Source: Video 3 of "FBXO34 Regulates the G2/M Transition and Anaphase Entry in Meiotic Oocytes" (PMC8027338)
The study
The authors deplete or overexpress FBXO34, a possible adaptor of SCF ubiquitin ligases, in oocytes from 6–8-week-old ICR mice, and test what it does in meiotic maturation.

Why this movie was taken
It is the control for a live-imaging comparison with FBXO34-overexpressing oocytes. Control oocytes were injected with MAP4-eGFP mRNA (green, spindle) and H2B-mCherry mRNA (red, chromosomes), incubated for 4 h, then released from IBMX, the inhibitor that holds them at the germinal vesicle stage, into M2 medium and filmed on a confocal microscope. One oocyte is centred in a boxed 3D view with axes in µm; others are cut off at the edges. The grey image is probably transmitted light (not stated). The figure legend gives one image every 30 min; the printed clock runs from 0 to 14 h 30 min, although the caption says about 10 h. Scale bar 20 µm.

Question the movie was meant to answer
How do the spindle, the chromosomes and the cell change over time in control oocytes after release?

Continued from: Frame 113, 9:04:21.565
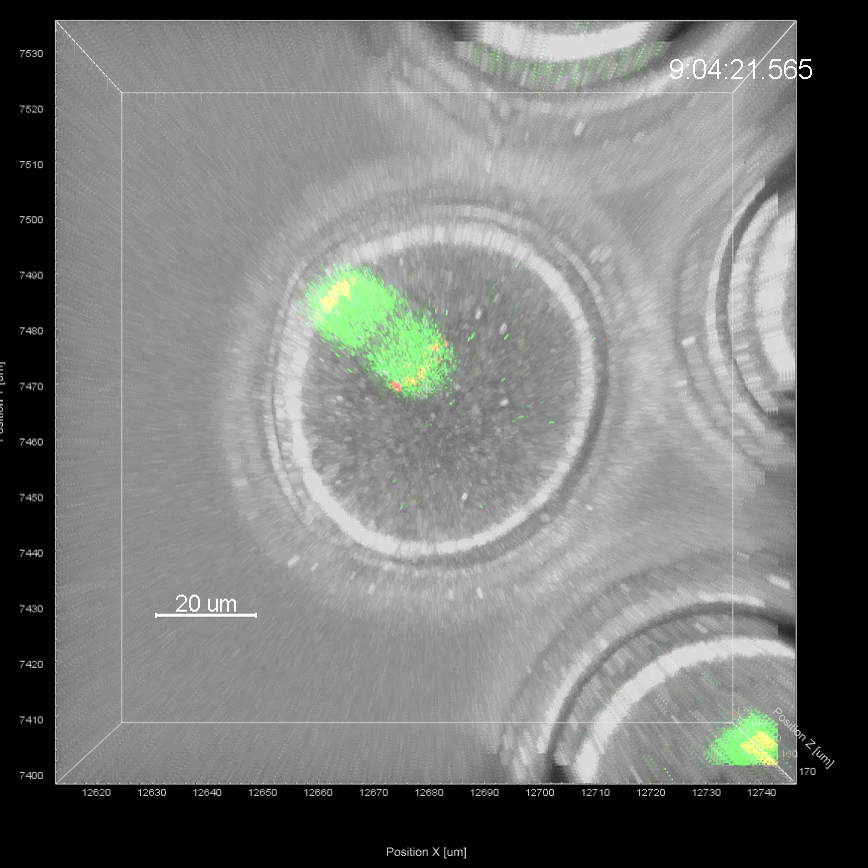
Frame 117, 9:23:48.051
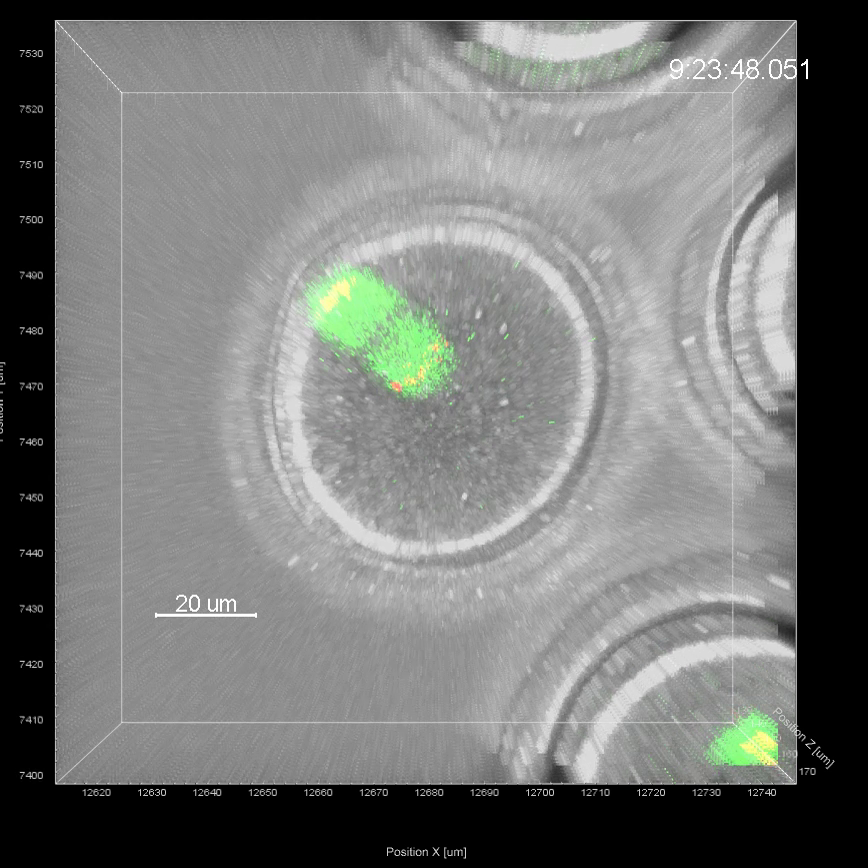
The oocyte remains as last described, in anaphase I, with no visible change over these 19 minutes. The two H2B sets stay about 20 µm apart, MAP4 keeps its slight waist between them, and the cortex over the outer set shows no further bulging and no closed furrow.

This is unlikely to be a real pause. In other mouse oocyte studies, the step from homologue separation to polar body extrusion takes only tens of minutes, so a living anaphase spindle should have changed by now. Cytoplasmic granules and the neighbouring oocyte's spindle are equally still, so these readings probably repeat the single image taken near 9:00. The interval therefore cannot tell us how fast the sets are parting, or whether RhoA-driven actomyosin has begun to constrict around the midzone.

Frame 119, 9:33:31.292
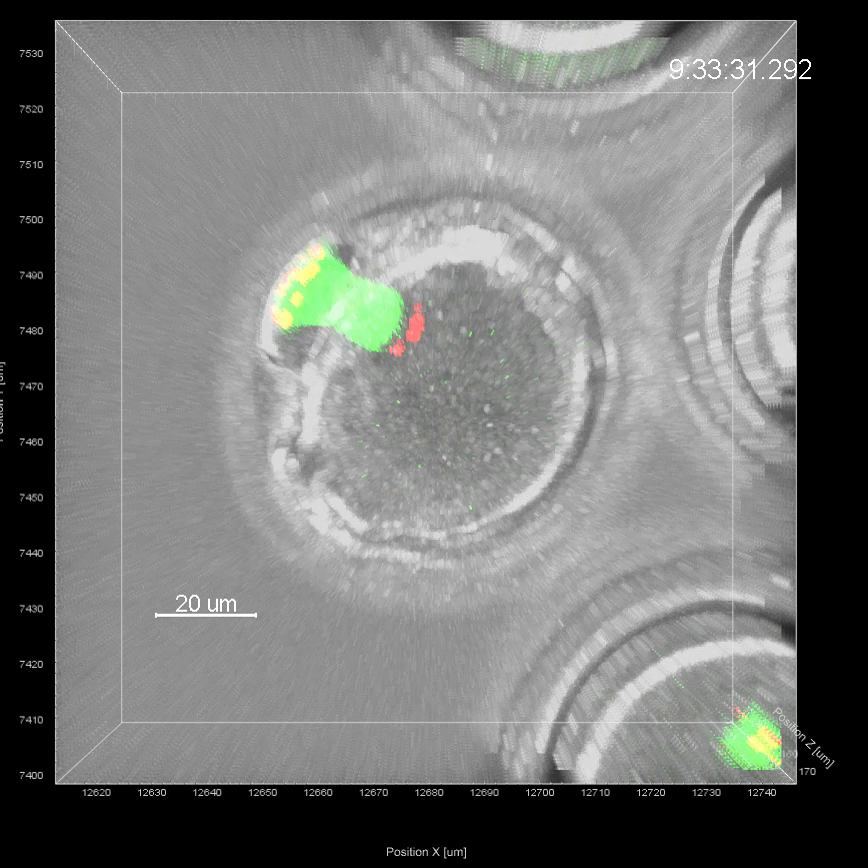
The oocyte has begun casting off its first polar body and is now in late anaphase to telophase I. The surface bulges around the outer H2B set, which lies spread along the bulge's cortex, and clefts indent the cell on both sides of the spindle's narrowed waist. RhoA-driven actomyosin is probably constricting there, guided by the midzone. MAP4 still runs unbroken through the neck, so the polar body is not yet cut off. The rest of the outline is also ragged, fitting a cortex under uneven contraction.

The sets remain about 20-22 µm apart, so chromosome separation was largely done; instead the whole spindle has moved outward and tilted. MAP4 no longer covers the inner set, which now sits bare beyond its end. Pole-side microtubules have probably disassembled as CDK1 fell, leaving bundled midzone microtubules. The set's stronger H2B supports overlying microtubules having masked it earlier. These changes appear together, probably in the acquisition near 9:30.

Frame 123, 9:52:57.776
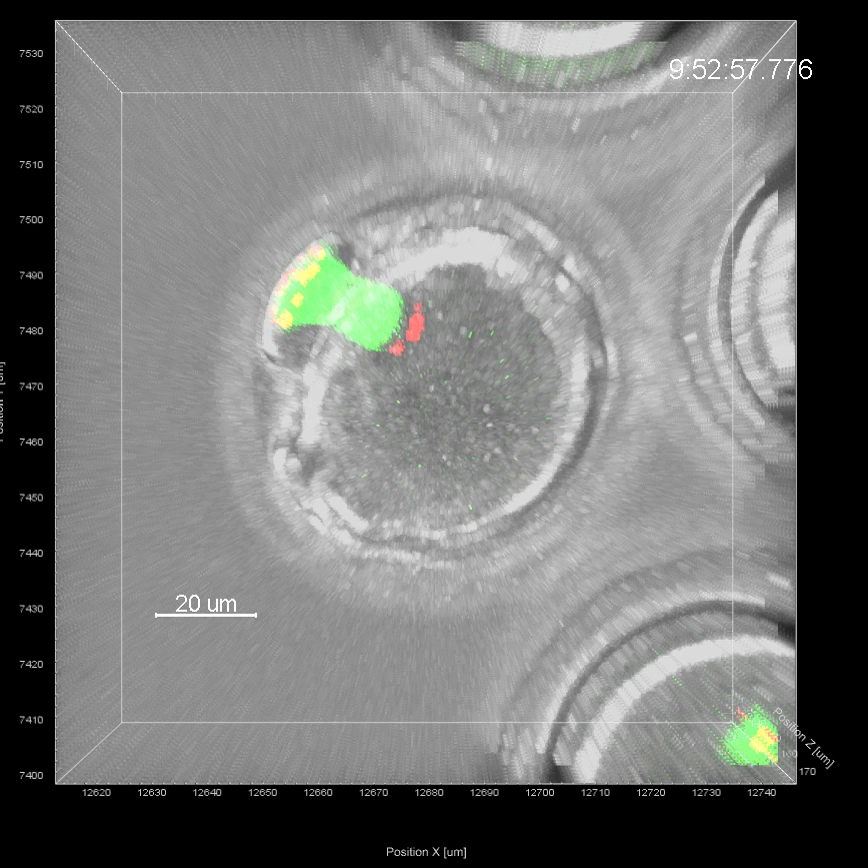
The oocyte shows no visible progress over these 19 minutes and stays in late anaphase to telophase I, with its first polar body bulging but still joined to the cell. MAP4 runs unbroken through the waisted neck, the clefts on either side are no deeper, the outer H2B set remains spread along the bulge's cortex, and the inner set sits bare just beyond the spindle's end.

A constricting actomyosin ring and a disassembling spindle should both have changed in this time, and even cytoplasmic granules hold their places, so these readings probably repeat the image taken near 9:30. The interval therefore does not show that cytokinesis has stalled, and it gives no ring closure rate. Whether the midzone microtubules are being squeezed into a midbody, and whether the inner chromosomes are already gathering a meiosis II spindle, must wait for the next acquisition.

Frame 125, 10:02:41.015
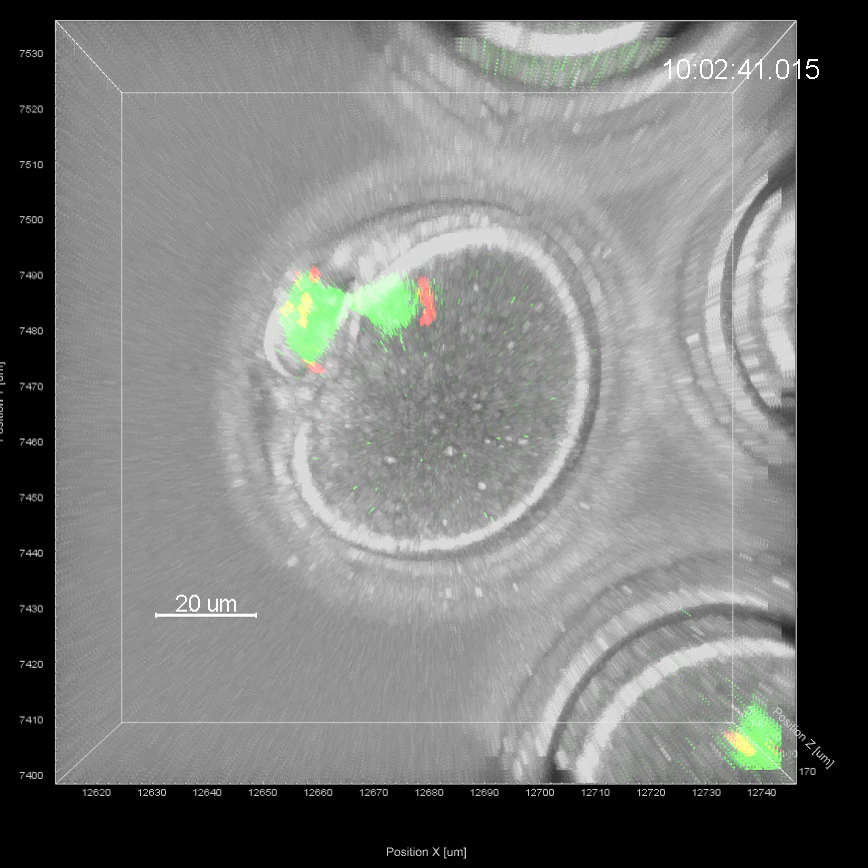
The oocyte has nearly pinched off its first polar body and is now in telophase I. The MAP4 waist has narrowed from about 10 µm to roughly 3 µm, giving an hourglass with one half in the polar body and one in the oocyte. An actomyosin ring has probably squeezed the antiparallel midzone microtubules toward a midbody. MAP4 still crosses the neck, so abscission is not shown.

The two H2B sets remain about 22 µm apart, so the ring closed around chromosomes that had already separated. The inner set has drawn its clumps into one compact bar just beyond the broad end of its half-spindle, where a few microtubules splay into the cytoplasm. The outer set stays scattered. The inner bar may precede meiosis II spindle assembly, but no new spindle is visible.

The main cell's outline has become smooth again, suggesting that general cortical contraction has relaxed while constriction stays focused at the neck. All this appears in one step, probably the acquisition near 10:00, supporting the view that the earlier stillness was not a stall.

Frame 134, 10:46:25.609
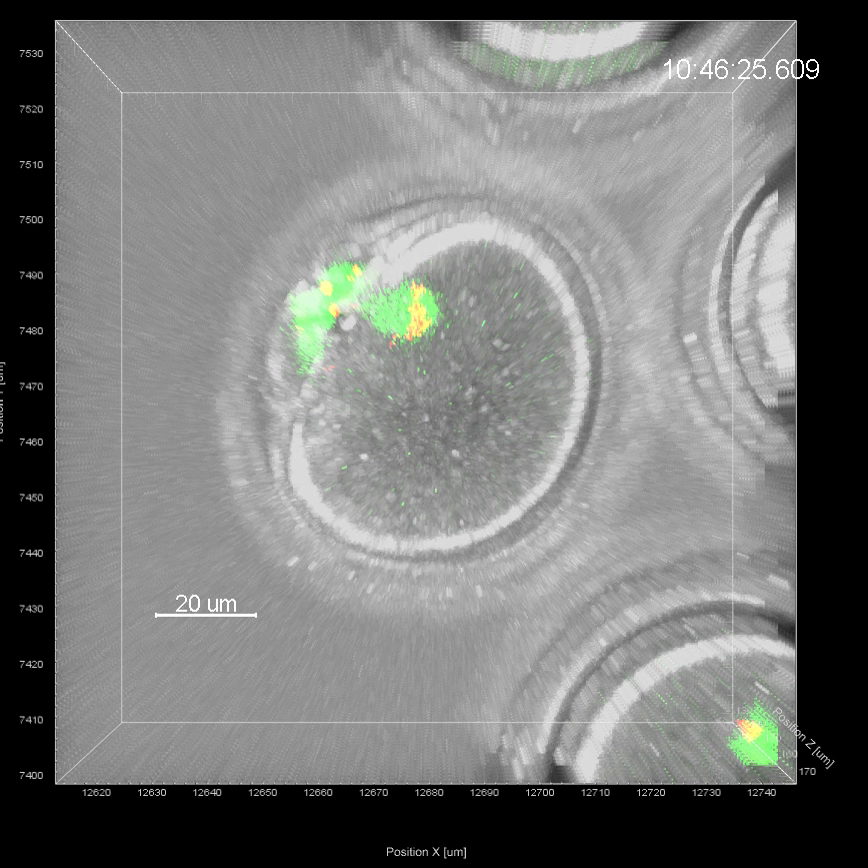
The oocyte appears to be going straight from telophase I into meiosis II, building microtubules around the chromosomes it kept. The inner H2B bar, bare at 10:02, is now covered by MAP4. The bar has moved about 2-3 µm back toward the neck, but the MAP4 edge has advanced further, by about 4-5 µm, and now reaches 2-3 µm beyond the bar into the cytoplasm. This suggests new assembly, probably driven by chromosomal Ran-GTP as CDK1 activity returns, although tilting could add some overlap. The chromosomes stay condensed with no nucleus re-forming, as expected in mouse oocytes, where the Mos-MAPK pathway helps prevent an interphase. The MAP4 mass still tapers toward the neck, so it probably includes remnants of the first spindle and is not yet a clear bipolar one.

The polar body's MAP4 has lost its half-hourglass shape and spread along the oocyte surface, with scattered H2B clumps now about 15 µm from the inner set. The polar body has probably rolled or flattened rather than re-fused. The symmetric waist is gone, but the two MAP4 masses still nearly touch, so abscission remains unproven. The changes appear together near 10:30.

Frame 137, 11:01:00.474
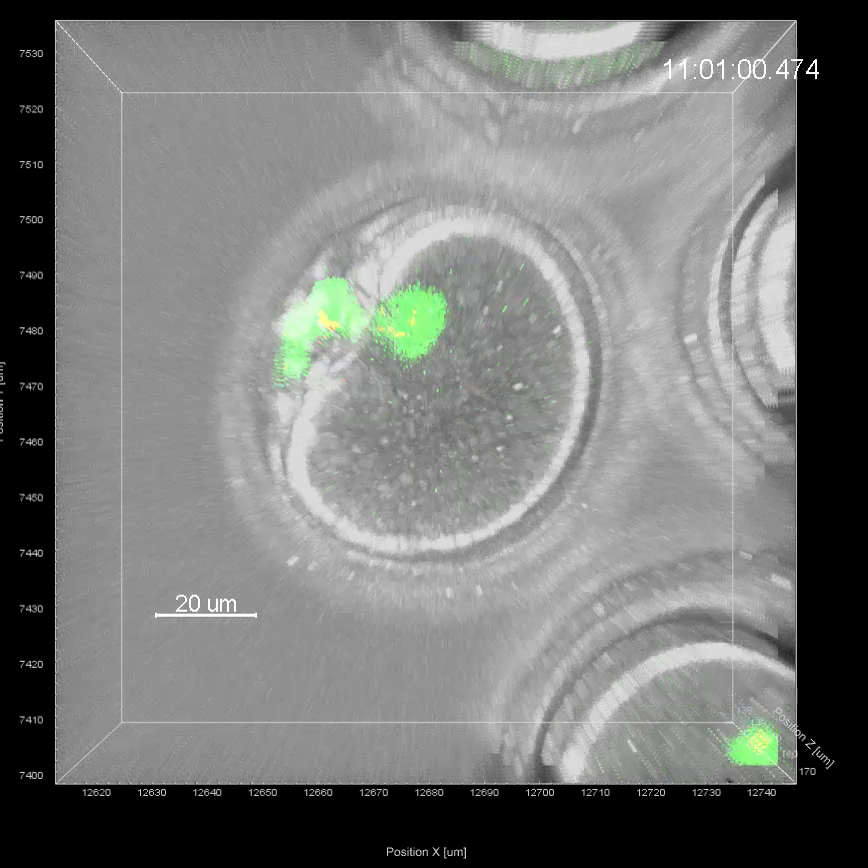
The oocyte is building its second spindle, and the first spindle's remnant is being absorbed or lost. The inner MAP4 mass has changed from a wedge tapering to the neck into a denser, nearly round ball, widening from about 12 to 14 µm across while its length barely changes. This strengthens the case for new meiosis II assembly, since simple tilting would not readily add microtubules all round. Chromosomal Ran-GTP and returning CDK1 activity are probably driving it, as in meiosis I. No two poles are clear yet.

The H2B bar has broken up into faint patches within the ball, some nearer the neck. This is not evidence of chromosome loss or decondensation: H2B also falls by about half in the polar body and in the neighbouring oocyte at the same image, so weaker detection probably contributes. The drop is larger inside the ball, so microtubules growing around the chromosomes may mask them as well.

The polar body is more sharply set off: the oocyte cortex folds inward on both sides, and MAP4 narrows almost to a point between the two cells. The ring has probably closed further, though abscission remains unproven. All this appears in one step near 11:00.

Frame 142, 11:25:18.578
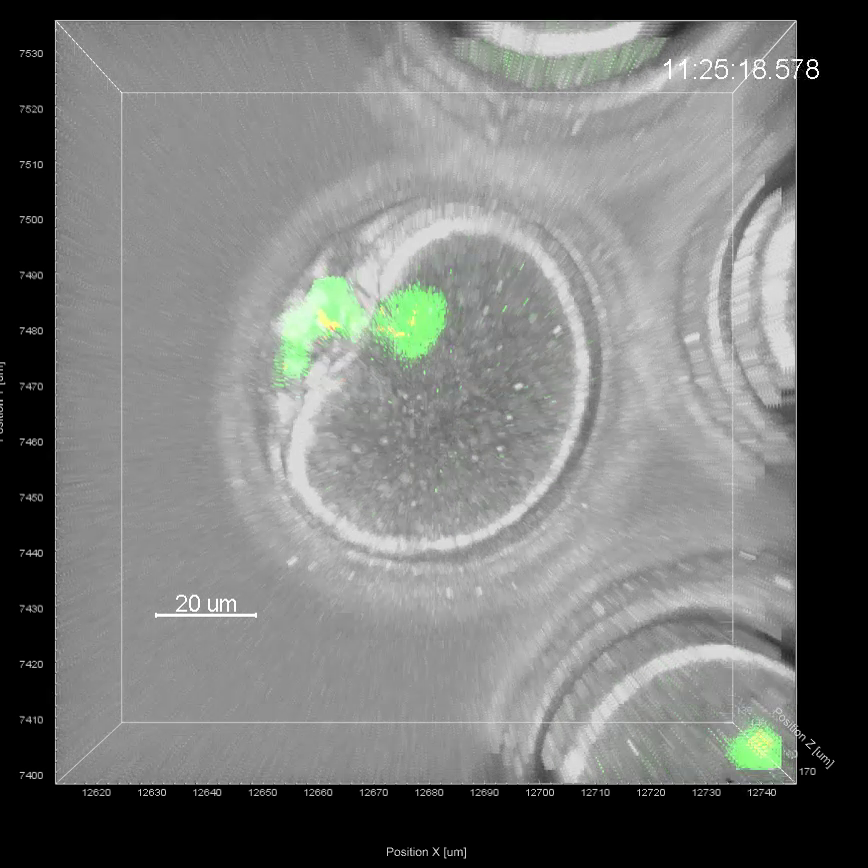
The oocyte shows no visible progress over these 24 minutes and remains early in meiosis II spindle assembly. MAP4 still marks a nearly round ball without clear poles, the H2B patches within it keep their places, and the polar body stays joined to it, in projection, by the same narrow MAP4 point.

A growing spindle should reshape and its chromosomes jostle in this time, yet even cytoplasmic granules hold position, so these readings probably repeat the image taken near 11:00. The stillness is therefore neither a stall in pole sorting nor the metaphase II arrest that Emi2 normally imposes by restraining APC/C, since the oocyte has not yet shown a bipolar spindle or an aligned plate. Abscission also remains unresolved.

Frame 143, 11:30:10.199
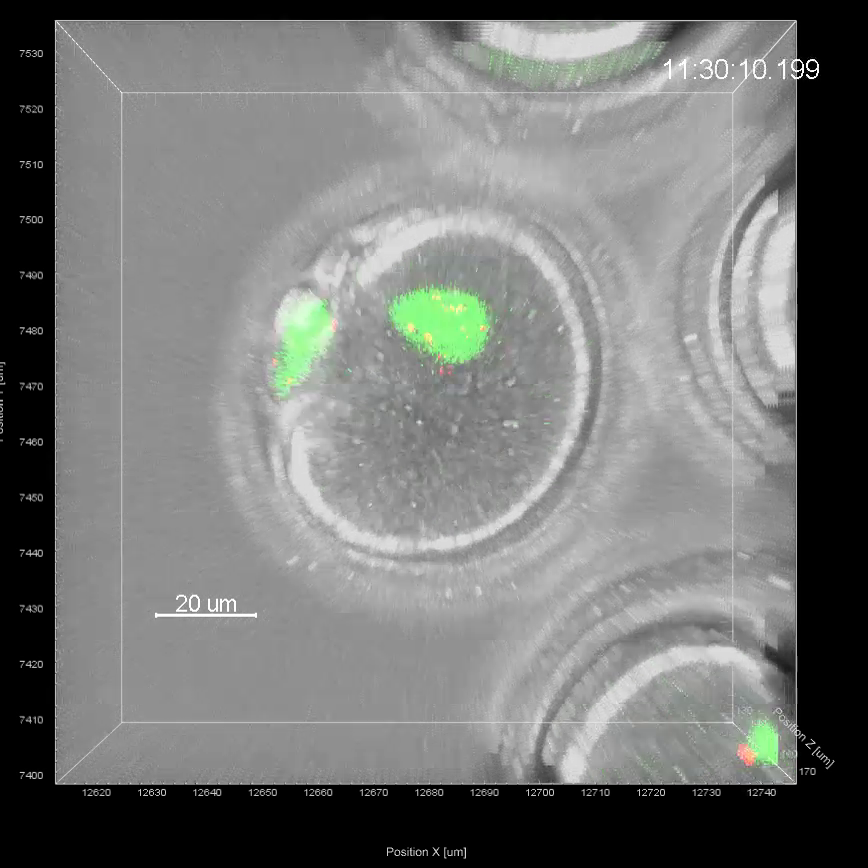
The oocyte's meiosis II spindle has parted from the polar body and is growing, in what is probably prometaphase II. The nearly round MAP4 ball has become a blunt oval, about 5 µm longer with little change in width, as expected if kinesin-5 and pole sorting are beginning to set an axis. H2B clumps reappear across its face and rim, two just outside, with no plate. The chromosomes therefore stayed condensed; H2B recovers in the neighbouring oocyte too, so better detection as well as less masking by microtubules could explain their return.

The MAP4 point joining the two cells is gone, leaving a gap of about 10 µm, while the polar body's MAP4 has drawn into a compact strip. Abscission is now likely, though a thin bridge could escape detection. The inward folds have opened as the oocyte rounds up.

The spindle lies about 6 µm further inward, perhaps because a tether was lost, although rotation of the oocyte could contribute. It may still lie near cortex above or below. The neighbour changes too, so this is probably a new acquisition near 11:30.

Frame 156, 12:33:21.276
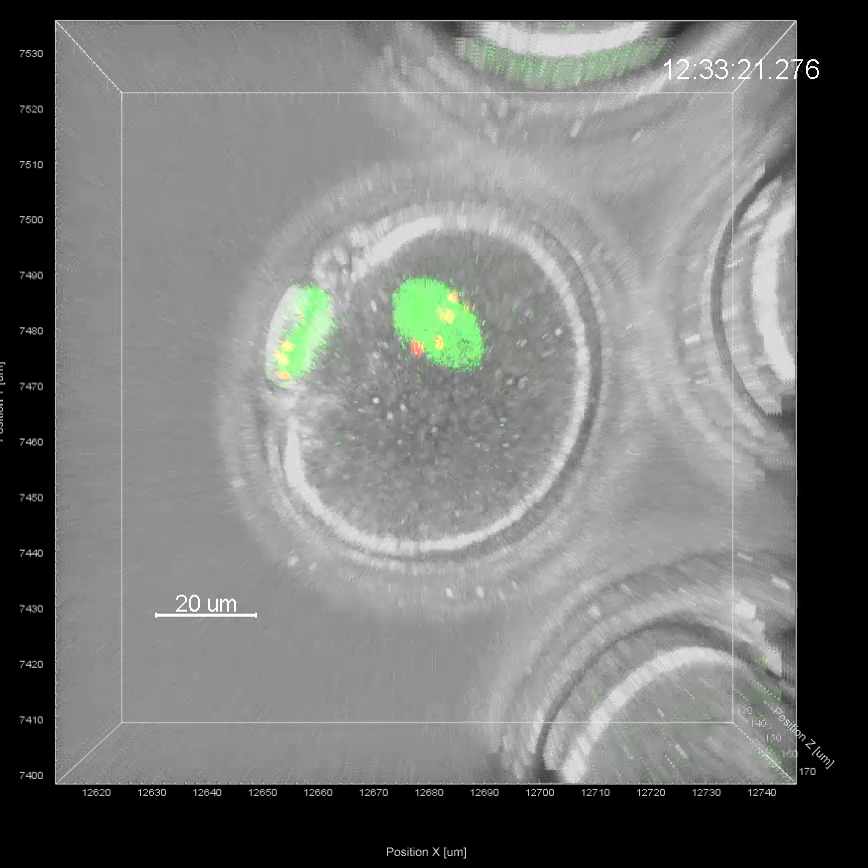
The oocyte has turned its second spindle bipolar and is probably in late prometaphase II, nearing metaphase II. MAP4 first stretched from a blunt oval into a clear ellipse about 24 µm long by 12:00, while H2B clumps gathered across its middle. By the current image the spindle is about 2 µm shorter and steeper, still crossed by a gappy chromosome band. Kinesin-5 and pole sorting probably set the axis; kinetochores then draw sister-chromatid pairs to the equator. The later shortening could be tilt or force balancing. A conspicuous clump at the spindle rim lies on the equatorial line, so in this view it is the edge of the band; smaller clumps still sit 2-3 µm off it. No sisters separate, and Emi2-dependent arrest cannot yet be inferred.

Bipolarity and a chromosome band emerged within about an hour of the rounded stage, versus several hours in meiosis I. The spindle stays inside the oocyte's outline, separated from the polar body, which supports abscission. The polar body keeps its MAP4 and has H2B clumps strung along it, so its microtubules persist without a recognisable bipolar spindle.

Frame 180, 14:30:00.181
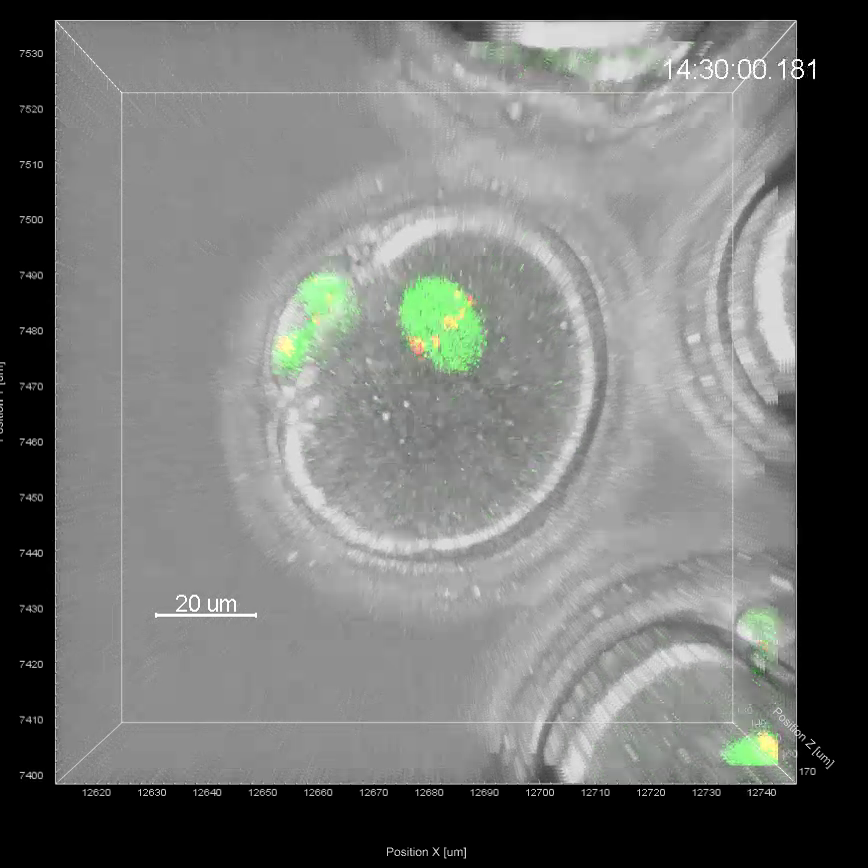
The oocyte has kept a bipolar meiosis II spindle for two hours and is probably settling into metaphase II arrest. The MAP4 ellipse shortens by only 1-2 µm as its axis steepens slightly, suggesting that microtubule turnover and outward and inward forces now nearly balance. H2B clumps shift and regroup across its middle, probably as kinetochores correct attachments, but their spread along the spindle stays about as narrow as in the last image of meiosis I before anaphase. The cluster at the spindle rim stays on the equatorial line, so it is probably the plate's edge; one smaller clump still lies 2-3 µm off, and complete alignment is not shown. No sisters separate and no second polar body forms. Emi2 is known to hold this state by restraining APC/C until fertilisation; an active checkpoint could contribute here.

The polar body is less stable. Its compact MAP4 strip lengthens by about 3 µm near 13:00, with one end paler and a thin middle, then becomes two uneven lobes by 14:30, with H2B clumps in and between them. Its microtubules are probably being reorganised or lost, though it may also be changing shape or starting to fragment.

A neighbour now shows a MAP4 mass and a separate small body with H2B, probably its polar body. Both may have drifted or rotated into view, so its extrusion time is unknown.

